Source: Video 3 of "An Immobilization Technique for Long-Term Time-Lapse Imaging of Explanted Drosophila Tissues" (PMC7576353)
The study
The authors hold dissected Drosophila tissues in low-gelling agarose under culture medium and film them live, mostly by two-photon microscopy, to follow cell behaviour in larval and adult tissues.

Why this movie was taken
Quiescent neuroblasts (neural stem cells) are small and send a basal fiber toward the neuropil; active ones are larger and lack it. A neuroblast division gives a neuroblast and a smaller ganglion mother cell (GMC). Cultured young larval CNS, shown in greyscale, in two parts played one after the other. Part 1: late first-instar ventral nerve cord, grh-GAL4 driving CD4::tdTomato (membrane) in a subset of neuroblasts; a label points to the "dividing neural stem cell". Scale bar 10 µm. Part 2: a neuroblast and a GMC, grh-GAL4 driving CD8::GFP (membrane) and syn21-GFP-p10 (cytoplasmic GFP). Scale bar 5 µm. Clock is hh:mm:ss; it reads 00:00:00 at the start of part 1 and 01:12:00 at the end of part 2, and probably restarts between parts. Frame interval not stated.

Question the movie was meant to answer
What becomes of the basal fiber when a neuroblast leaves quiescence, and in the cells that come from it?

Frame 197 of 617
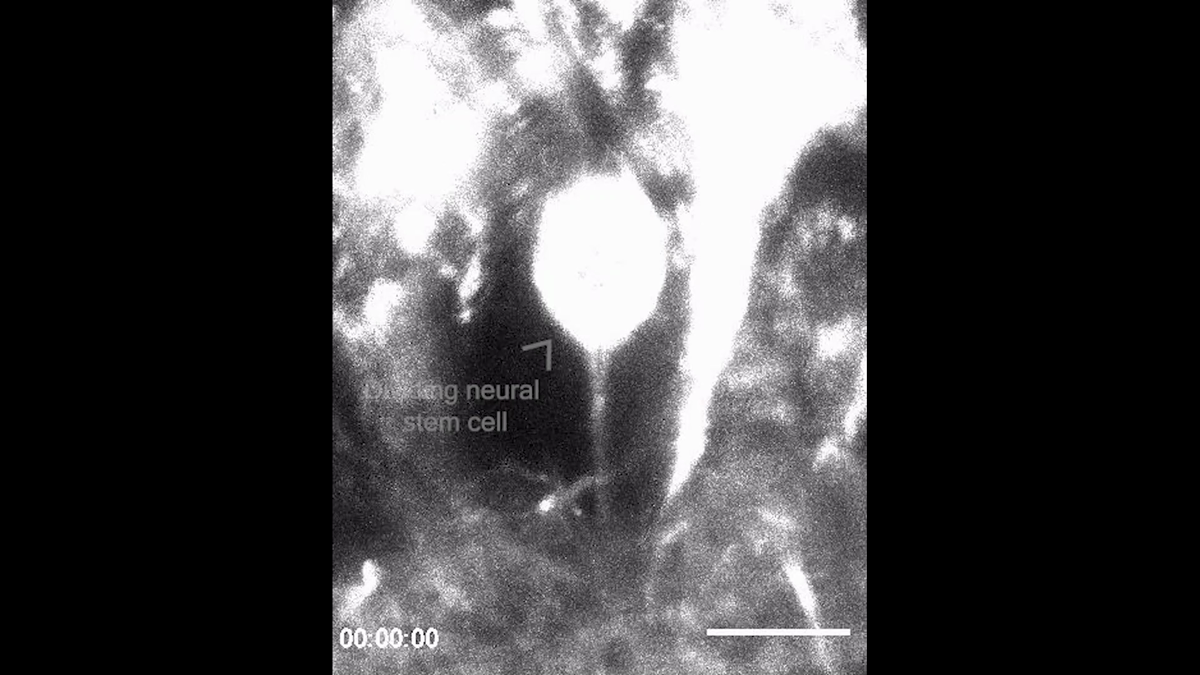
This neuroblast in the larval ventral nerve cord appears to be leaving quiescence while still keeping the basal fiber of its resting state. CD4::tdTomato, driven in a subset of neuroblasts by grh-GAL4, marks its membrane. The soma is about 9 µm wide and 12 µm long, and it tapers into one thin process running at least 10 µm, presumably toward the neuropil, with a slight swelling partway along.

From other work, many neuroblasts stop dividing in the late embryo and shrink to roughly 4–5 µm. After the larva feeds, amino acids sensed by the fat body cause glia to release insulin-like peptides. These activate PI3K/Akt signalling in the neuroblasts, which grow and re-enter the cell cycle. Each division is then asymmetric, renewing the neuroblast and budding off a smaller GMC, usually on the basal side, where the fiber emerges here.

The large size therefore suggests growth has already happened, and the fiber shows that growth alone need not remove it. The cell is labelled as dividing, but no furrow or daughter is visible yet, and the saturated soma hides any mitotic stage. The movie can test whether the fiber retracts, is severed or passes to the GMC. A neighbouring labelled structure with a much thicker tapering extension may be another neuroblast, or several overlapping cells.

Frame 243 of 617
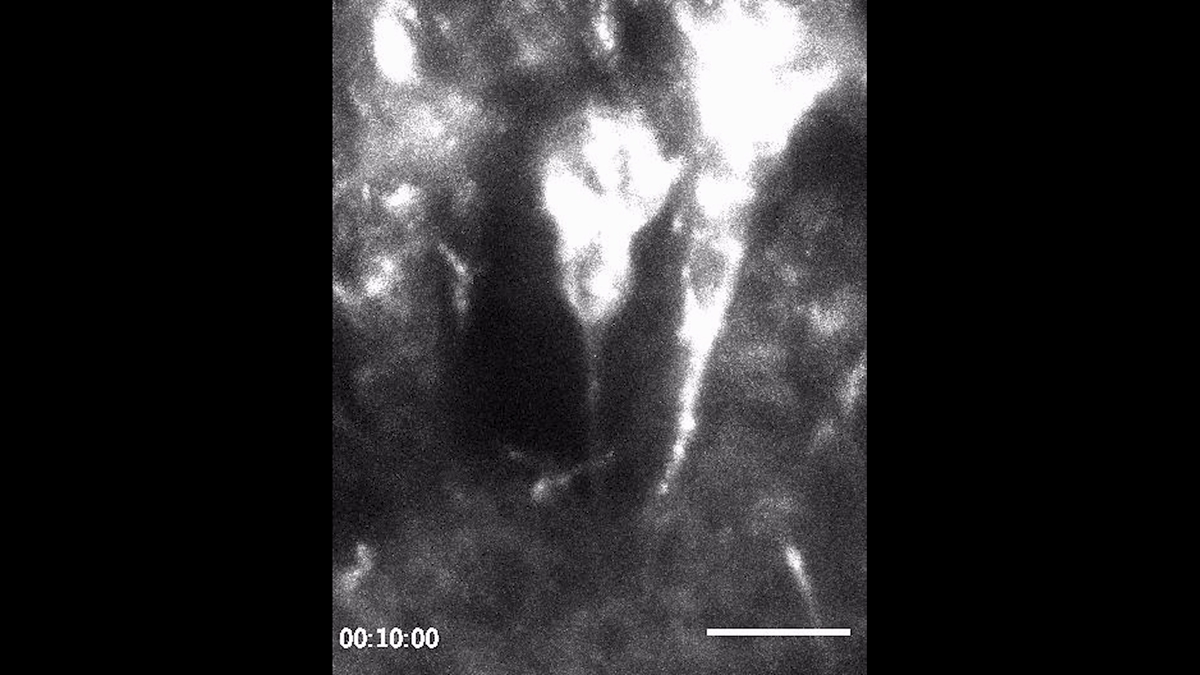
The neuroblast rounds up for mitosis and then divides asymmetrically, with the fiber attached throughout and ending up on the GMC side. By 4 minutes its tapered base has become round, with a small dim patch in the middle where the chromosomes and spindle probably lie. By 8 minutes it is lengthening apically but has no waist, and the fiber still leaves its basal pole. At 10 minutes a broad apical lobe about 9 µm wide and a basal lobe about 5 µm wide are separated by a waist, and the fiber emerges from the smaller lobe. This order, rounding, lengthening and then a waist within about 2 minutes, fits metaphase, anaphase and the start of cytokinesis.

Relative to a nearby crossing process, the base of the soma has moved apically by about 2 µm, as expected when a cell rounds up against a fiber that stays in place.

In other larval neuroblasts, apical Par proteins orient the spindle, and a basally displaced actomyosin furrow separates the small GMC, which receives fate determinants such as Prospero. That machinery probably acts here, placing the furrow above the fiber's base so that the GMC would inherit it without retraction.

The fiber looks fainter, but so does the whole field, so this is not evidence of loss. Bright membrane at the waist hides whether the two cells have separated.

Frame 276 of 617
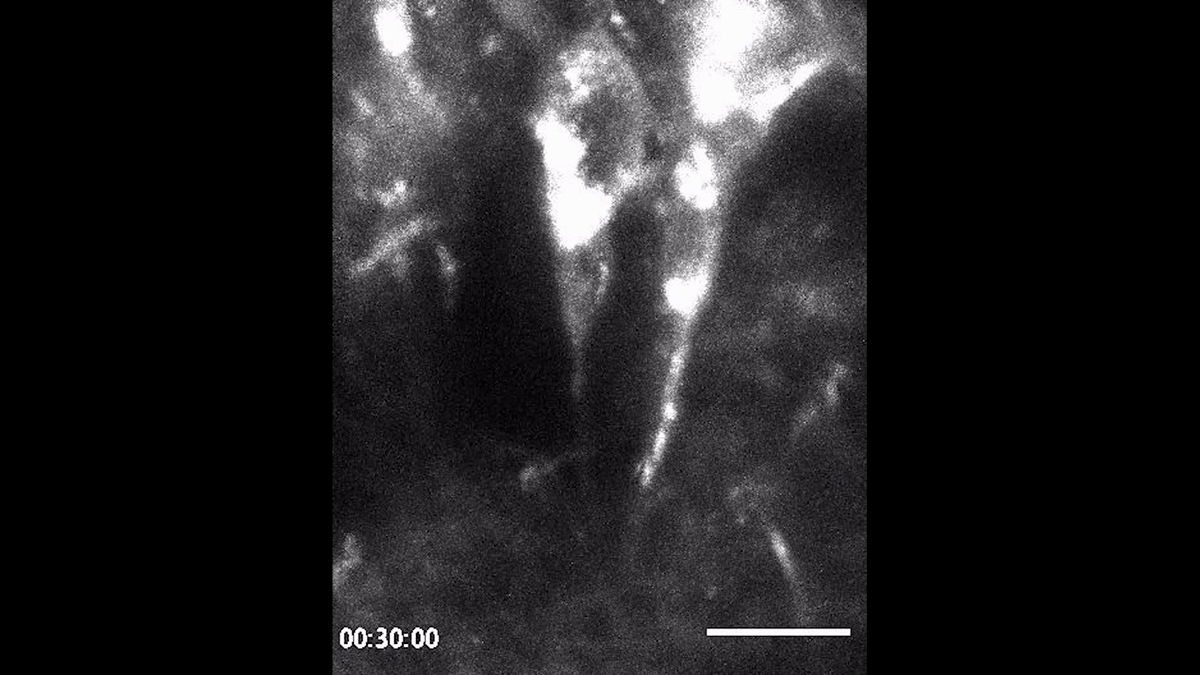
The neuroblast has divided asymmetrically, and its basal fiber has gone to the GMC. By 12 minutes the waist had pinched in to under 4 µm above a rounded basal lobe, as expected of a contracting actomyosin ring, which follows directly from the rounding and lengthening seen before it. From 16 minutes a sharp step in CD4::tdTomato signal separates the bright neuroblast base from the dimmer GMC, and it persists to 30 minutes, although complete abscission cannot be resolved.

The GMC has since changed from round to a tapered cell about 3 µm wide, probably as its mitotic cortex softened, and the fiber still leaves its tip. The fiber's far end is now hard to follow, but the fading field leaves retraction unproven.

In the neuroblast, bright marker that was lobed during division now lies beside and below a dim oval about 5 µm across. This is probably the re-formed interphase nucleus, with internal membranes displaced around it. No fiber leaves the neuroblast separately, so inheritance fits better than retraction before division.

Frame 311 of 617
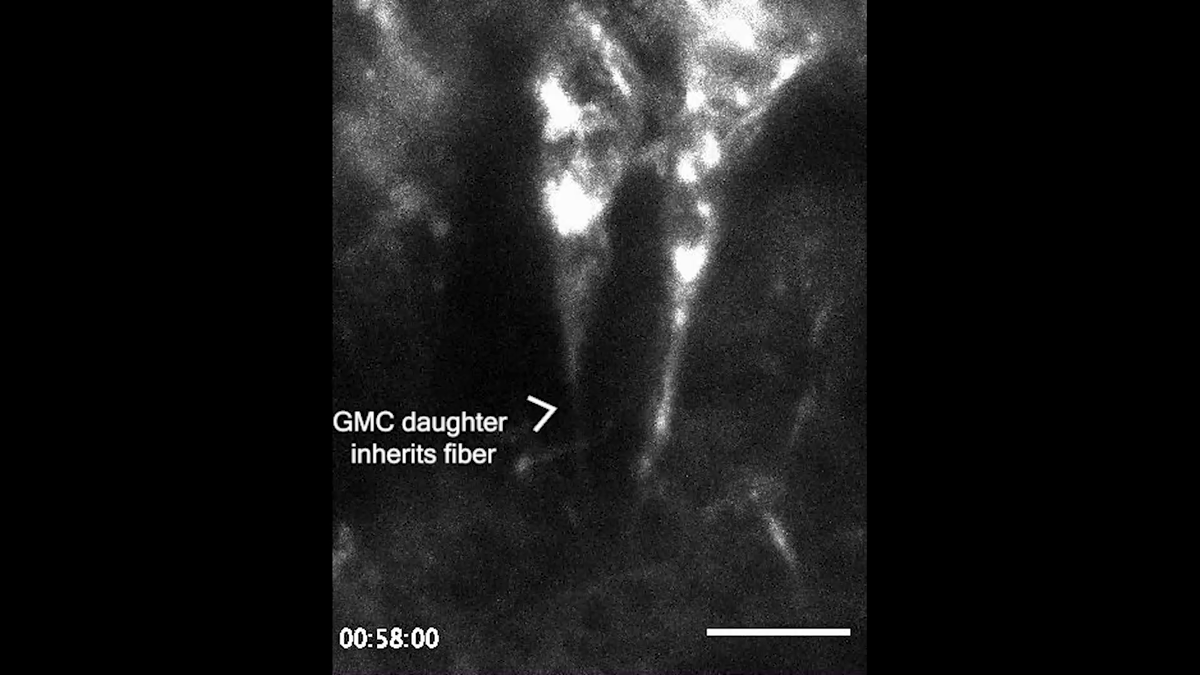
The GMC is keeping the basal fiber it inherited, with no sign of retraction or severing over the next half hour. Its body still tapers into the fiber, which at 46 minutes can be followed about 7 µm to the same crossing process, and perhaps just beyond. This weakens the earlier possibility of retraction: dim signal probably hid the far end. By 58 minutes the distal part is again barely detectable, so its later fate remains open. Adhesion and a stable cytoskeleton may hold it in place, but neither is labelled.

Meanwhile the neuroblast's internal membranes rearrange: CD4::tdTomato puncta appear between 36 and 52 minutes, then are less evident beside two large clumps. These may be endosomes, Golgi or lysosomes moving through the focal plane. The GMC stays much dimmer, consistent with most of this membrane pool staying in the neuroblast, which grows no replacement fiber.

The neighbour, with a nucleus-sized dim oval above its persistent process, may be a quiescent neuroblast or another fiber-bearing GMC.

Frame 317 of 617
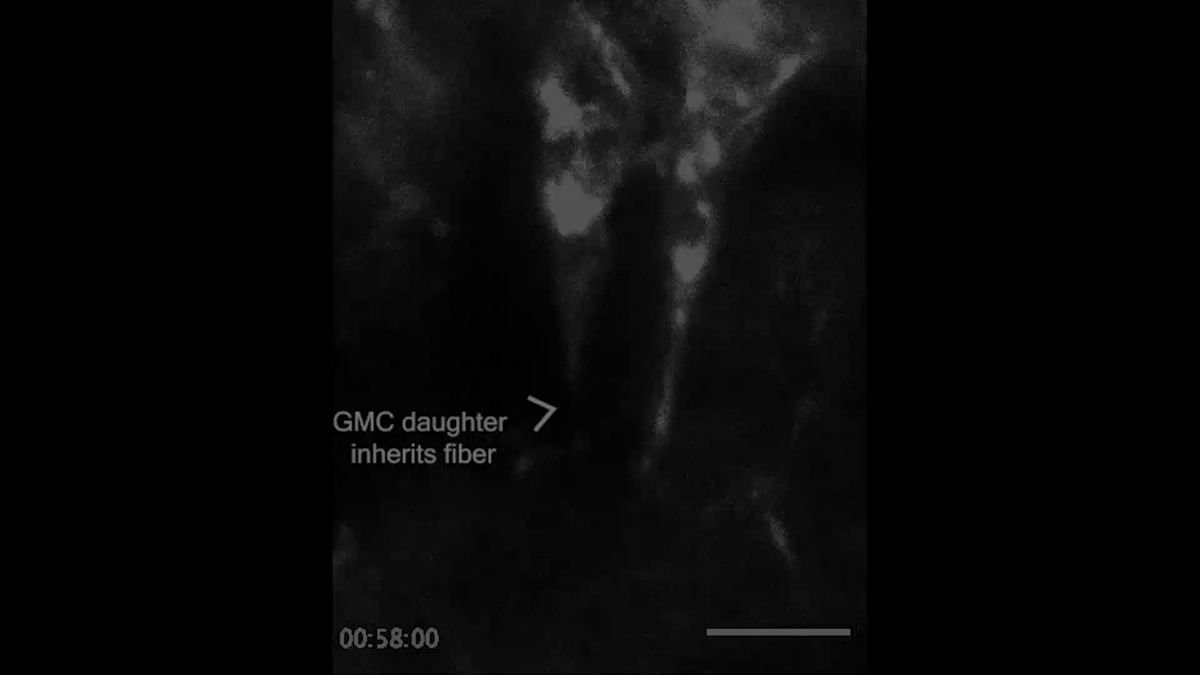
The cells have not changed: the clock stays at 58 minutes, and the neuroblast, GMC and neighbour keep the same outlines. Everything dims together, lettering included, so this is an edited fade-out and not loss of CD4::tdTomato or withdrawal of the fiber.

Part 1 therefore ends with the GMC still tapering into the inherited fiber, roughly 48 minutes after the dividing shape was seen, and with no replacement fiber visible on the neuroblast. The neuroblast seems to lose its fiber by partitioning it at division, not by retracting it. Still open is what the GMC does with it. In other work, most GMCs divide once into two neurons or glia, so the fiber could be retracted, passed to one daughter or perhaps reused as a neurite.

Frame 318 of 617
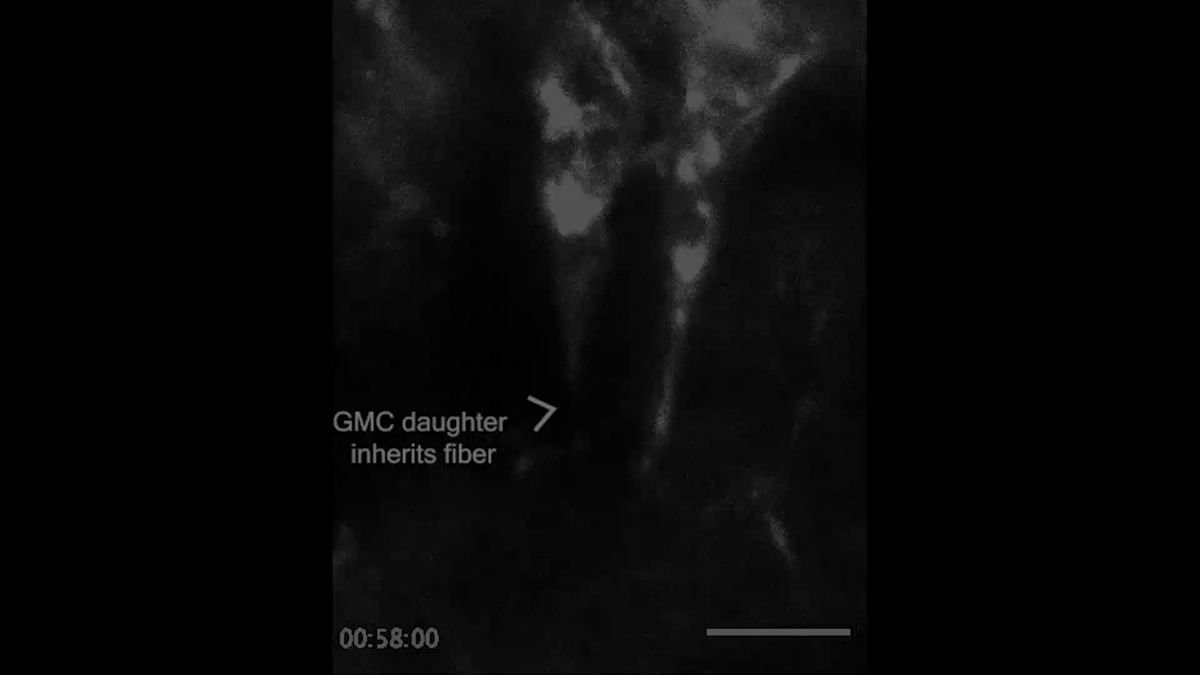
The neuroblast, its GMC and the fiber-bearing neighbour are unchanged: the clock still reads 58 minutes and this is the same held image, dimmed by the edited fade, so no biological time has passed. The GMC still narrows below the bright base of the neuroblast. The authors' label, "GMC daughter inherits fiber", points just beyond where the CD4::tdTomato signal can be followed, so the label gives their reading but adds no independent evidence about the fiber's far end.

The case for inheritance still rests on the earlier sequence, in which the furrow formed above the fiber's base and the fiber then stayed on the smaller daughter. What the GMC later does with the fiber remains untested.

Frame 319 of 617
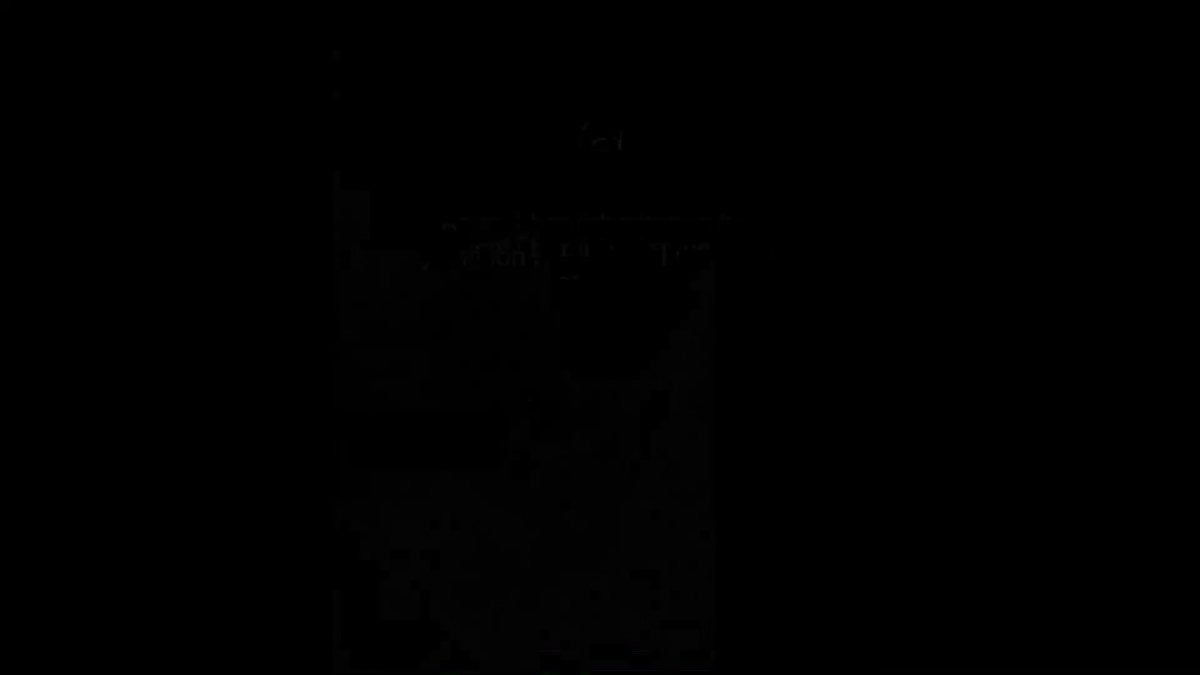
No cell is visible in this frame: the neuroblast, its GMC and the neighbour have gone because the movie has cut to a nearly black title card, on which faint lettering is starting to appear. CD4::tdTomato has not been lost and the fiber has not withdrawn, and nothing here adds to or weakens the case that the GMC inherited it.

Part 1 therefore leaves that GMC's fiber unresolved beyond 58 minutes. Part 2 should address the next step, presumably in a different neuroblast–GMC pair, so it cannot be read as the same cells continuing. Its cytoplasmic GFP should help, because it fills a process as long as the process stays open to the cell body, whereas CD8::GFP outlines the membrane. Together they could show whether a GMC's fiber retracts, detaches or passes to one of its own daughters.

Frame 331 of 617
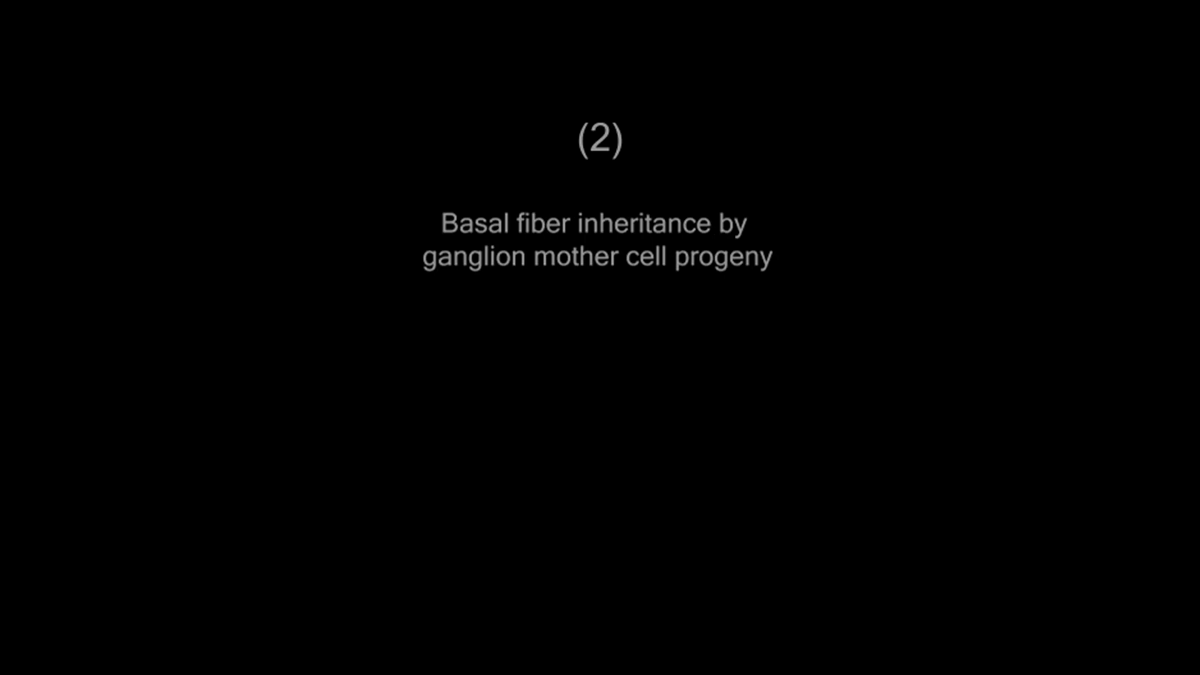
No cells are shown in this interval, so no biological time can be read from it; the title card now states the authors' claim for part 2, "Basal fiber inheritance by ganglion mother cell progeny". They are therefore proposing that the fiber outlasts a second division and passes to a cell born from the GMC, instead of retracting or being shed beforehand. That remains their reading until the cells appear.

In other work, a GMC's terminal division usually yields two similar-sized siblings, often made different by Numb and Notch. A single fiber could go to one sibling if the furrow forms to one side of its base, or be split or lost if the furrow cuts through it. Convincing evidence would be a GMC that bears the fiber before dividing, and afterwards a fiber continuous with only one daughter. Whether that daughter then reuses it as a neurite would need longer following or a neuronal marker.

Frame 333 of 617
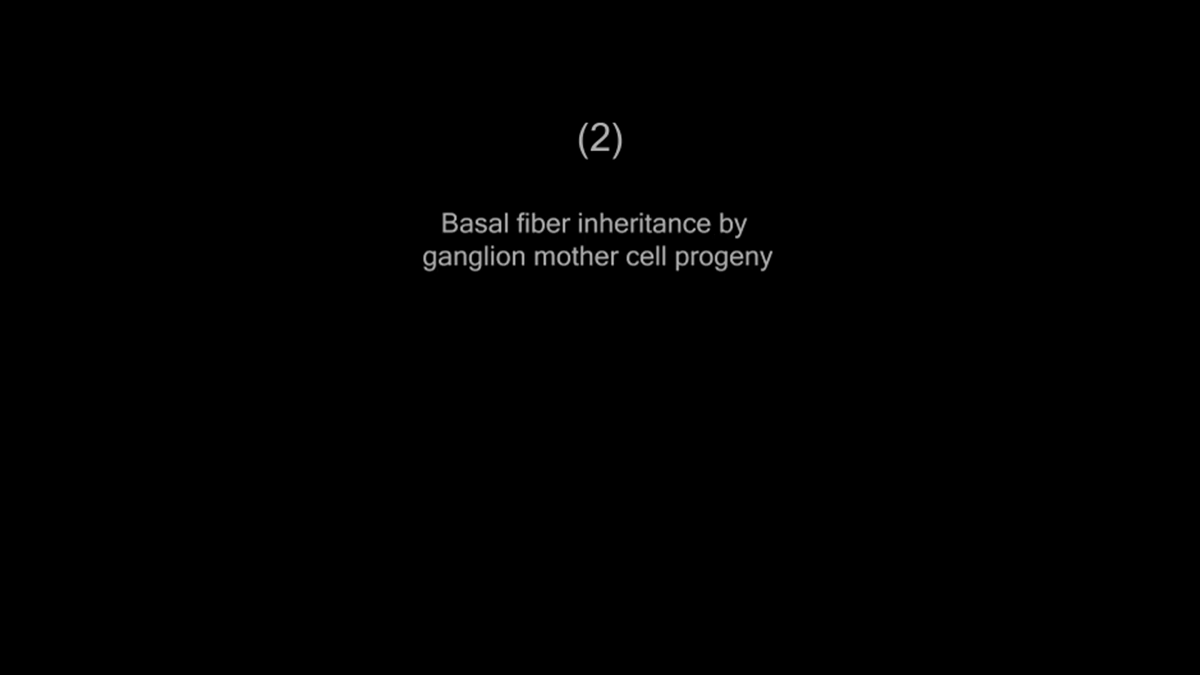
No cells are visible yet: the part 2 title card is only brightening, so no biological time has passed and the claim that GMC progeny inherit the fiber is still untested.

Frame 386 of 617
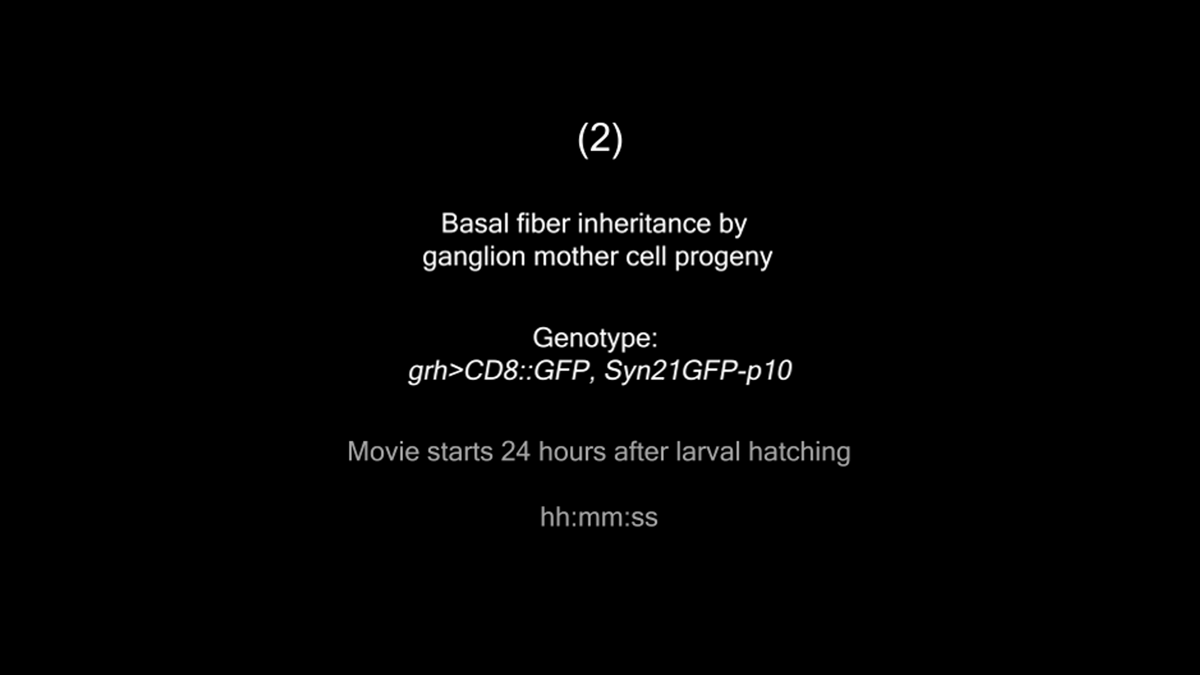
No cells are shown yet, so the claim that GMC progeny inherit the fiber remains untested. The card does add the developmental stage: filming starts 24 hours after larval hatching, near the first-to-second instar transition at 25 °C. In other work, many ventral nerve cord neuroblasts are re-entering the cell cycle around this time, at different moments. A GMC seen here could therefore be among the first born after quiescence, which is when a fiber would be available to inherit.

The genotype given is grh>CD8::GFP, Syn21GFP-p10. Syn21 and p10 are sequences that boost translation, so cytoplasmic GFP should be abundant enough to fill a thin fiber. The GMC and its daughters probably carry GFP largely inherited from the neuroblast, whether or not they still express grh-GAL4. Their signal would then help trace lineage and shape, but would not show what fate they adopt.

